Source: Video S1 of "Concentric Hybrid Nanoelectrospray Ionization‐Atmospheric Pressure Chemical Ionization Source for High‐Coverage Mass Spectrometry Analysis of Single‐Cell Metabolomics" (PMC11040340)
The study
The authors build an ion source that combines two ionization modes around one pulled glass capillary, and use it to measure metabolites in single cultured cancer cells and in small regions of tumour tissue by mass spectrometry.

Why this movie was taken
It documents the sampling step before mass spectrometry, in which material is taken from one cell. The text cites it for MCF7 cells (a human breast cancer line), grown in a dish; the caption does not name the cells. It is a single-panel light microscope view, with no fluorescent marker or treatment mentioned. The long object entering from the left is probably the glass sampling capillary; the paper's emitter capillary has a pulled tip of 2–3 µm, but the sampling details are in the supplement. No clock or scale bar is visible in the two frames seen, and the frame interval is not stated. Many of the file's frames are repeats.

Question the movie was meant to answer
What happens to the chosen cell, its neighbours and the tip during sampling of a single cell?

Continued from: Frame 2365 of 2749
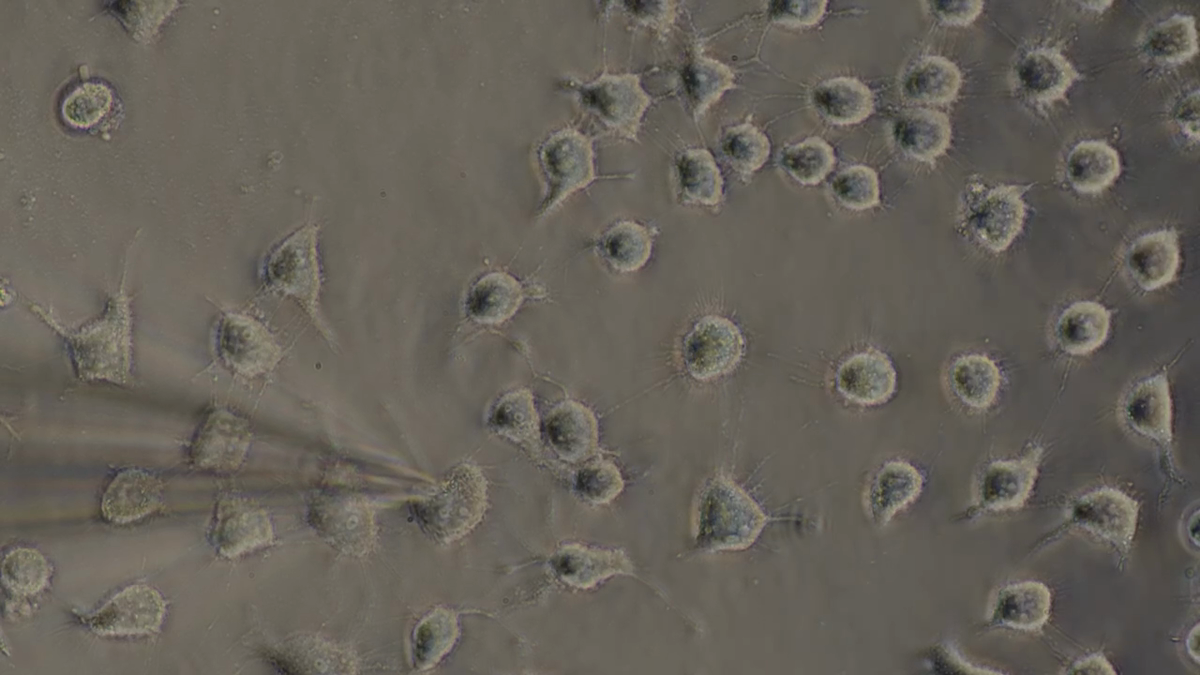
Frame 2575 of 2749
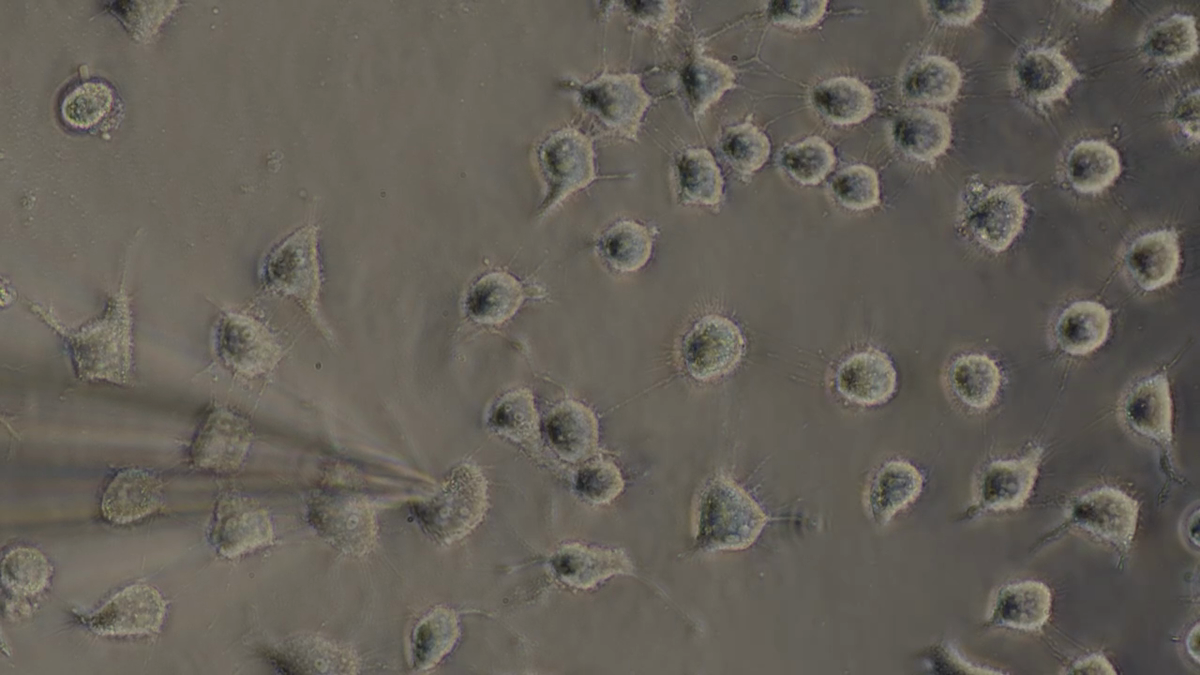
Fluid keeps shuttling in the capillary with little net gain: the curved edge in the bore swings between about 1.7 and 1.9 target-cell widths behind the tip several times. The target cell does not visibly pulse with it. Its granular body and rounded far margin stay in place, and the glass edges neither advance into its near side nor withdraw.

This fits a tip that is open mainly to the medium, but it does not rule out sampling from the cell. For a roughly rounded cell, losing a tenth of its volume would narrow it by only about 3%, which would be hard to see here, and mixing in the bore could carry some cytosol in with each swing. The notch-like near margin below the tip also stays the same, which fits a passive dent or ordinary contrast better than a spreading membrane wound.

The neighbours beneath the shaft hold their outlines. Far from the tip, the blebbed cell keeps the same bleb cluster and the rounded cells keep their short surface fibres, with only fine grain varying. There is still no sign of a response beyond the target, although repeated frames may make the real time short.

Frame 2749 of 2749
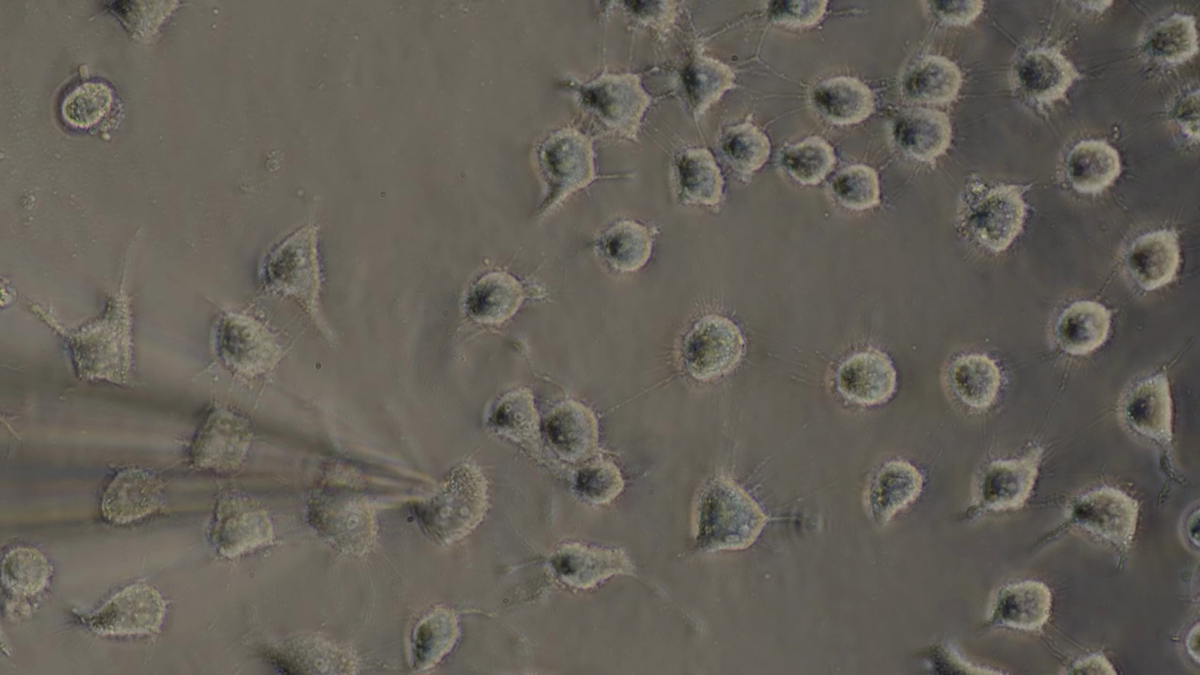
The target cell did not visibly change as the movie ends: its granular body, rounded far margin and notch-like near margin hold, with the capillary's converging edges still meeting it. The fluid edge in the bore moves a little toward the tip and back, ending about 1.8 cell widths behind it. The tip is not seen to leave, so the movie does not show whether the membrane would reseal, tear or spring back once the glass is gone.

Across the movie, the capillary very probably filled: the edge of its fluid moved from close to the tip to nearly two cell widths back, in steps, and later swung to and fro. The target kept its outline and attachment, which argues against whole-cell aspiration, and suggests that much of the fluid was medium. The target's texture did coarsen lastingly, so it probably responded to the tip. A minor share of cytosol is plausible, but a puncture is not seen directly.

The neighbours beneath the shaft stay in place, and the distant blebbed cell keeps its bleb cluster, so any mechanical effect appears confined to the target. Unchanged shape does not show that their metabolism was undisturbed.

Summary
These cells, probably MCF7, hold separate metabolite pools behind their plasma membranes, and the capillary must open one pool without disturbing the rest. No clock is visible, so times are frame numbers.

The main event is inside the glass. A boundary, probably the edge of a liquid column, moves back from the tip: about 0.8 of a target-cell width by frame 253, just over one by 500, 1.3 after a jump near 1355, and 1.7 by 2065. From about 2200 it swings between roughly 1.6 and 2 cell widths. Fluid therefore probably enters the tip in pulses and is later partly pushed out and drawn in again.

The target keeps its outline and attachment. Its texture coarsens from about frame 1000 to 1700 and stays coarse, and its near margin looks notched. Between stretches with similar focus (about 1040–1110 and 2060–2130) its fine texture rises by about 17%, while nearly all other cells stay within 4%. Near 2143 the tip and the target's near side blur abruptly and recover within about ten frames.

Neighbours stay in place. Their changing fibres follow a focus drift: specks on bare dish turn from dark to bright over the same frames, and partly back.

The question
The movie answers partly. The tip stays on the target's near side and is not seen to leave. Fluid very probably enters the capillary, but its source is not shown. The filled bore reaches a volume of the same order as the cell by rough geometry, yet the cell does not shrink, and it does not swell when the column moves back toward the tip between about 2260 and 2310. Much of the fluid is therefore probably medium, and a tight seal is unlikely; a smaller share of cytosol remains possible. For comparison, cytoplasm extraction from macrophage-like cells in other work removed 40–70% of cell volume with a visible drop in size (PMC9402441). Whole-cell aspiration is excluded. Neighbours, including those beneath the shaft, are not dragged. Metabolic effects are not shown.

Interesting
First, the fluid edge swings without the target shrinking or swelling. If much of the sample is medium, the cell's metabolites would be diluted; in single-cell lipidomics, deliberately drawing extra buffer lowered detection (PMC11886952). Confidence that fluid moves is fairly high, that it is mostly medium moderate. Put a membrane-impermeant dye in the medium and another in the cytosol, and follow both in the bore.

Second, the target alone coarsens, starting well after contact. Cortex contraction over a slackened membrane, or slow damage under the tip, could explain it. Confidence that it is specific to the target is good, in the cause low. Film a cell touched without suction at fixed focus, with actin and calcium reporters.

Third, thin strands link cells in the upper cluster. They become clear as focus drifts, so they probably existed before. They could be retraction fibres or membrane nanotubes; if open, they would make a "single cell" less isolated. Confidence in the strands is fair, in open connections very low. Label membrane and actin, then test dye transfer between cells.

